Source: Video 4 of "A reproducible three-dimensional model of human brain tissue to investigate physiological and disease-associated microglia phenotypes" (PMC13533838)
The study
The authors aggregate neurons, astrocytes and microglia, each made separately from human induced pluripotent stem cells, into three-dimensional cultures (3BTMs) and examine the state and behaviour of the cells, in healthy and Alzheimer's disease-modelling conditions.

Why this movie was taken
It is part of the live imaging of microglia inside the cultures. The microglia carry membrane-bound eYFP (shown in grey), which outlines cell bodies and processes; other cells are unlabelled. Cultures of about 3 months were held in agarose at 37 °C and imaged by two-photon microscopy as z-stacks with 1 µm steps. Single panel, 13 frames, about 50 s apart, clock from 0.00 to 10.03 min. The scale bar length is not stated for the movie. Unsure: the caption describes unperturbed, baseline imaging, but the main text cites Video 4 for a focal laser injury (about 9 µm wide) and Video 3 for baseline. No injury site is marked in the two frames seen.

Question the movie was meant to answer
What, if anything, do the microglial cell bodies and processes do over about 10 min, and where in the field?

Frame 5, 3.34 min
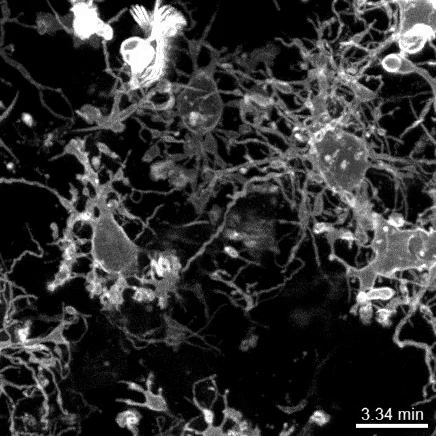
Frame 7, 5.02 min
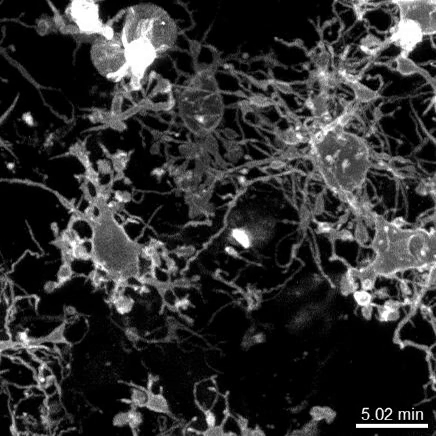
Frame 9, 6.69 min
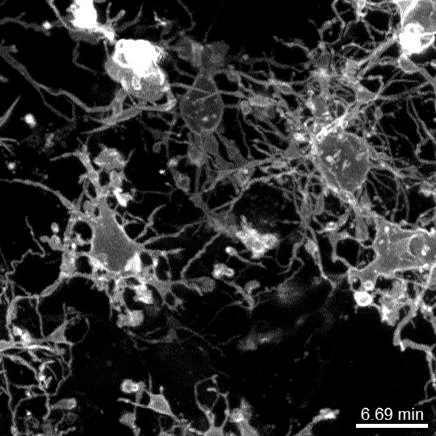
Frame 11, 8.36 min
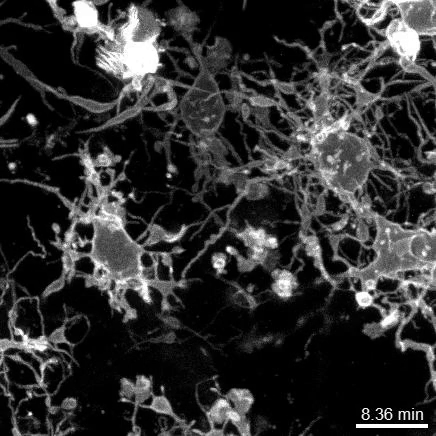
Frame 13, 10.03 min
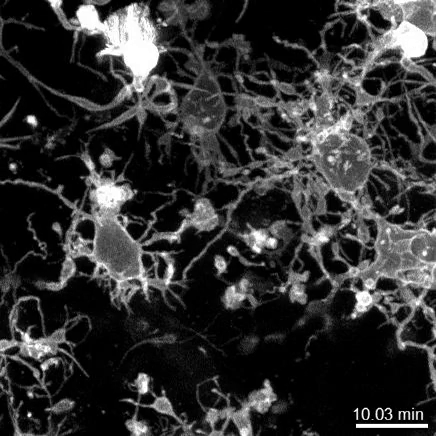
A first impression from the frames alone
Lobed process ends become prominent in two separated places late in a supposedly baseline recording. Seen: the small lower cells carry mostly thin branches in frames 1-5 and cauliflower-like lobes by frames 11-13, while ruffled masses accumulate in the gap from frame 7 and become several by frames 12-13. No lesion or common target is visible. Known: ATP and tissue stress can change microglial process shape and draw processes toward a source. Inference: a change in two separate places suits a diffuse cue, such as imaging light or tonic nucleotide release, better than one focal cue. A slow shift in imaged depth or chance could also contribute.

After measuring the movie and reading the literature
Club-shaped microglial tips shift about during baseline imaging
In one ten-minute film of undisturbed human microglia, club-like tips came to cover more area in two places but did not increase across the rest of the picture, which looks like ordinary roaming more than a stress signal spread through the tissue, although the cause was not tested.

The test that would settle the cause could not be run: this is one baseline movie, with no z-stack, light series, ATP sensor or blocker. One measurement also goes against my reading: total lobed area is flat in only 1 of 3 mask settings, borderline in one and rising late in one (15478 to 15474; 10559 to 12516; 11787 to 15102 px), and bright pixels in the field rise.

Microglia at rest keep extending and withdrawing processes. The first reader saw lobed tips become prominent late in two separate places and proposed a diffuse stress cue.

Seen. Lobed area rises in the central gap and at the lower edge in 3 of 3 settings (about 1.7 to 2.5 times). The number of lobes rises in the gap (slightly at one setting, 9.2 to 10.0), but at the lower edge it falls, from 5.0 to 2.2 per frame at the main setting: fewer, larger or merged lobes. Nor do the lower cells start with thin branches only; 9 of 11 tracked lobes were present in frames 1-5, and clubs are visible there by eye. Tips turn over: 35 of 43 tracked lobes in the gap, 9 of 11 at the lower edge and 150 of 196 elsewhere ended before the last frame, though the mask splits and merges objects.

The rest of the field is the best available control. There, area rises in 0 of 3 settings and lobe number falls in 3 of 3. Rising against falling tiles number 4/15, 6/8 and 5/12; after the laser injury in Video 1, 27 of 44 tiles rise. A cue acting across the whole field predicts a broad rise. It is not seen, but cells that differ in sensitivity are not excluded.

Depth. A faint process fades and haze appears, yet only 16 of 38 dim tiles change steadily, 14 of them in the lower field, and a bright spot stays constant. So imaged content changes in the lower field; a uniform shift is not shown. A lobe also grows beside a stable thin loop, which favours real shape change there.

Video 1 shows the same field with an injury. The injury disk fills from 1511 to 11105 px; the best baseline disk, chosen afterwards, goes from 620 to 2127 px. Nothing in this movie resembles ensheathment.

The source paper describes baseline surveillance in text; its figures were not available to open. The nearest opened work, PMC5783715, shows the same restless turnover in rodent slices. I therefore commit to ordinary surveillance at about 65%. Its cause, and whether a weak local cue sat in the gap, remain untested.

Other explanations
1) Diffuse cue such as imaging light or tonic nucleotide (about 10%). For: two separated sites gain area; bright pixels and, at grey 80, total area rise late. Against: rest of field rises in 0 of 3 settings, lobe number falls there and at the lower edge. Not excluded: cells could differ in sensitivity.
2) Weak local cue in the gap, e.g. focal ATP or an unlabelled dying cell (about 15%). For: gap area and number rise in 3 of 3 settings; best 60-px disk (x 260, y 270) goes 620 to 2127 px, with lobes from several neighbours by eye. Against: disk chosen afterwards; does not explain the lower edge; the injury disk goes 1511 to 11105 px; no ensheathment.
3) Mainly depth shift, little shape change (about 9%). For: fading process, haze, growing outline. Against: 22 of 38 dim tiles do neither and changes cluster in the lower field; stable bright spot and loop beside a growing lobe.
4) The file really is an injury movie, as the main text's numbering implies (about 1%). Video 1 shows the same field with ring and ensheathment; this movie has neither.

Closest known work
Nearest opened: PMC5783715 (opened, passages): microglia in rodent slices constantly extend and retract processes over 5 min in control conditions, independently of P2Y12. Same: baseline turnover. Different: human cells in 3D culture here, and lobed tips counted. What is left as new is only a description: local gain of lobed-tip area in two sites of one movie.
PMC13533838 (source, opened): baseline surveillance and equal speeds; no lobe count found.
PMC11208608 (opened, passages): focal ATP events recruit processes in mouse slices via P2Y12 and CX3CR1; ATP was measured there, not here.
PMC12606696 (opened, passages): human iPSC microglia in sliced organoids show process motility; no lobe count in passages.
PMC7798195 (opened, passages) and PMC6513965 (opened, passages): baseline/resting imaging, then laser damage; like Videos 4 and 1.
PMC10929239 (opened, passages) and PMC9586953 (opened, passages): baseline motility index; processes drawn to active spines.
PMC7250868 (not opened; abstract only): frequent phagocytic cups near axotomized motoneurons.

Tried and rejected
Bleaching: mean stable. Lateral drift: steady, corrected. Ordering baseline and injury recordings by correlation: inconclusive, 0.574 for frame 1, 0.55 for frame 13; order is inferred from the absence of a scar. Withdrawn from my first version: that total lobe area is flat in general (1 of 3 settings only), and that a slow depth shift affects the whole field (16 of 38 dim tiles change, 14 of them in the lower field). Searches (titles and abstracts only) found no closer case.

